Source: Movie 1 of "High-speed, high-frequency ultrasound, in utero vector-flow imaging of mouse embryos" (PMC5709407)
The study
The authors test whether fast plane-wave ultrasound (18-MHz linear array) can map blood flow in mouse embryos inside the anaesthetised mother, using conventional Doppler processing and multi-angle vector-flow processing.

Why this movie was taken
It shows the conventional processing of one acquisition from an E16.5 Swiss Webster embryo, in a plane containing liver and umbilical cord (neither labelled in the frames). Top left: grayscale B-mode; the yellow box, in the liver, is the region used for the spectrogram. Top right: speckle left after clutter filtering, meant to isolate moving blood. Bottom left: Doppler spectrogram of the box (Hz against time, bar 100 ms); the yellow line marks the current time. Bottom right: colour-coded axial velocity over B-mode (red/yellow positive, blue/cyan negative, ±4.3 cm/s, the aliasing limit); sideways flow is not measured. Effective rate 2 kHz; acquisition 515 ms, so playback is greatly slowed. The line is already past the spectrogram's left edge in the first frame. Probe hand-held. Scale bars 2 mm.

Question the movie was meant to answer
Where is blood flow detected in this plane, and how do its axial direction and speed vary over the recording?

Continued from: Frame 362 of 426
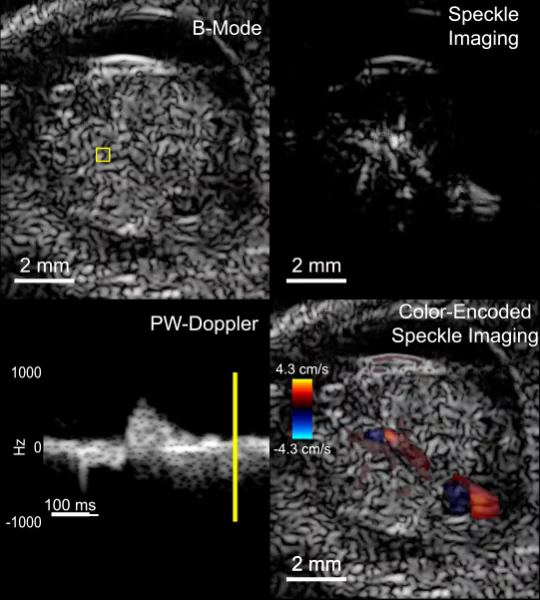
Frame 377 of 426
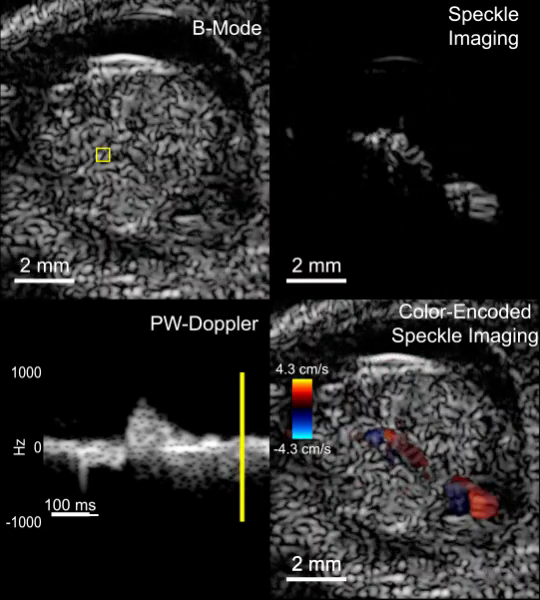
The liver limbs have now gone almost silent, while blood keeps moving through the arch and the presumed cord vessels. Over about 16 ms the last weak positive fragments and their speckle disappear below the crest, and the body-surface leakage fades at the same time. This supports my view that tissue motion added to the recent weak positive signal. The arch and the opposed cord patches survive that quieting with clear speckle, so their flow is much more securely blood.

A faint negative tongue appears just below the crest, at the root of the deeper limb. Negative flow filled the limbs from about here early in the recording, so it may mark a return to that phase, but a similar start later failed to develop. The sampled spectrum, strongest near zero, does not yet show a turn.

The arch again resembles its opening state, with a negative shallow end and positive deeper limb. The cord patches barely change, so no arterial surge accompanies this.

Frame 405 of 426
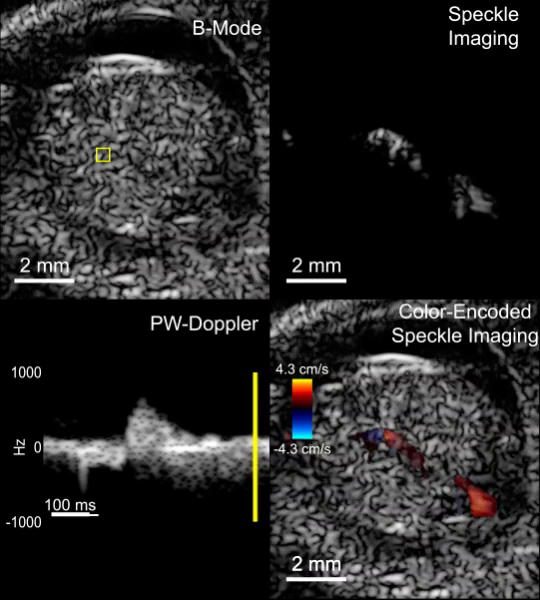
The presumed cord's two streams now part ways: the negative one nearly stops being detected while its positive neighbour keeps flowing. Over about 29 ms the negative patch narrows and dims toward zero velocity, leaving only a trace, whereas the positive patch narrows but stays fairly fast. This fits an umbilical artery running down late in the cardiac cycle beside a vein with more continuous flow. In the paper's heart-and-cord movie, the cord sample likewise holds continuous flow of one sign and an opposite flow that stays near-silent for about 145 ms before surging. A silent artery late in the cycle need not be abnormal at this age: end-diastolic flow was detected in 38% of mouse umbilical arteries at E15.5 and 94% at E18.5 (PMC4227466). Speckle thins across the pair, so drift out of the slice could contribute, although the body-surface leakage has vanished and gross motion looks smaller.

About 275 ms have passed since the streak first appeared, without a second onset. If it is arterial, the heart is beating slower than roughly 220 per minute, perhaps slowed by anaesthesia.

The negative tongue below the crest fades within about 15 ms, so it did not restart flow into the liver limbs, which stay almost silent. The arch keeps its opposed ends with little change in speed, and the sampled spectrum stays strongest near zero.

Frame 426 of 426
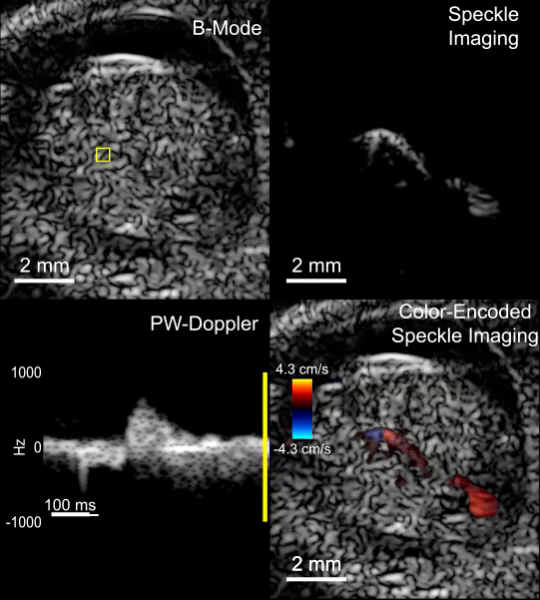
The recording ends in a quiet phase, with blood still moving through the arch and the outer positive vessel. Over about 22 ms the last trace of negative flow beside that vessel disappears, while the positive stream keeps its speed and its narrow neck extends slightly toward the arch. This supports pulsatile flow running down beside a more continuous stream, as in an umbilical artery and vein, though only one pulse was captured. No second onset has come in the 290–300 ms since that pulse began, so either the heart is below about 210 beats per minute or the streak was not a simple arterial pulse.

The arch holds its opposed ends as its speckle becomes more continuous. The liver limbs are not wholly silent: a weak positive stub persists near the sampled site, and a small positive fleck appears deeper. With the spectrum still strongest near zero, neither shows a new surge. The liver's to-and-fro flow was thus seen once, leaving its cardiac origin and vessel identity unproven.

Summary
A late-gestation mouse embryo depends on its placenta, and the umbilical vein feeds the liver. By the cursor against the 100 ms bar, frames are 1.0–1.1 ms apart. The three displays are not synchronous: the map trails the sampled spectrum by up to about 30 ms, and speckle trails the map by about 15 ms.

At first, blood rose through an outer, presumed cord vessel and an arch, then bent over the arch's crest; the paper's vector-flow movie of this plane supports one such stream. A negative spike reached the liver sample at about frames 30–45. Slow flow then left the crest into two liver limbs and a shallow spur, while the arch and outer vessel slowed. The sampled spectrum turned positive near frame 128 and peaked near 165. On the map, a negative streak beside the outer vessel, with a second negative fleck shallow to the liver limbs, began at about 143; the limbs then reversed at 157–166 and the spur at about 177, so blood converged on the crest. The arch and outer vessel regained speed. The limbs stayed slowly positive and had faded by 362–377. The fleck ended near 340 and the streak near 405, while the arch and outer vessel persisted. This resembles an umbilical artery beside its vein, but vessel identities are unproven.

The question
Largely answered for axial flow. It is detected in the arch and spur, two liver limbs, an outer vessel pair and a shallow fleck (frames 1, 122, 241). The limbs change from negative (65–151) to slow positive (170–351), then nearly disappear (377–426). The outer vessel stays positive but slows by about a third from 1 to 151 and recovers by 268; its neighbour shows one long negative pulse (143–405). Sampled frequencies peak near ±600 Hz, about 2.6 cm/s; a few cord points probably alias beyond 4.3 cm/s (187, 241). True speed, sideways flow and vessel identity remain unresolved here. Slice motion and surface leakage weaken claims about small changes, and no cycle repeats, so the rhythm is not established.

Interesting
1. The limbs and spur first carry blood away from the crest, then toward it (frames 65–187), with opposite signs on its two sides. The venous inflow slows in the first phase and recovers in the second. This order matches adult hepatic veins, where atrial contraction pushes blood back and ventricular systole draws it out (PMC11576717). I am fairly confident in the reversal, but not in its cause. In mouse embryos, ductus venosus reversal and umbilical venous pulsation have been used as signs of abnormal flow (PMC4227466), so anaesthetic depression is worth testing with simultaneous ECG and a tissue-motion measurement.

2. A single negative pulse runs beside persistent positive flow, suggesting an umbilical artery and vein. The paper's heart-and-cord movie shows a similar pairing: continuous flow of one sign, and an opposite flow near-silent for about 145 ms before it surges. No second onset follows within 290–300 ms, implying below roughly 210 beats per minute if arterial, perhaps from anaesthesia. Confidence is good for the pair, low for the rate. Longer recordings with cardiac gating, at varied anaesthetic depth, could test this.

3. The liver spike precedes the surge by about 95 ms. It could mark atrial contraction, making the delay partly atrioventricular; a tissue jerk could also explain it. Confidence is low. Simultaneous recording of atrial and ventricular wall motion would show whether the sequence repeats in step with each beat.

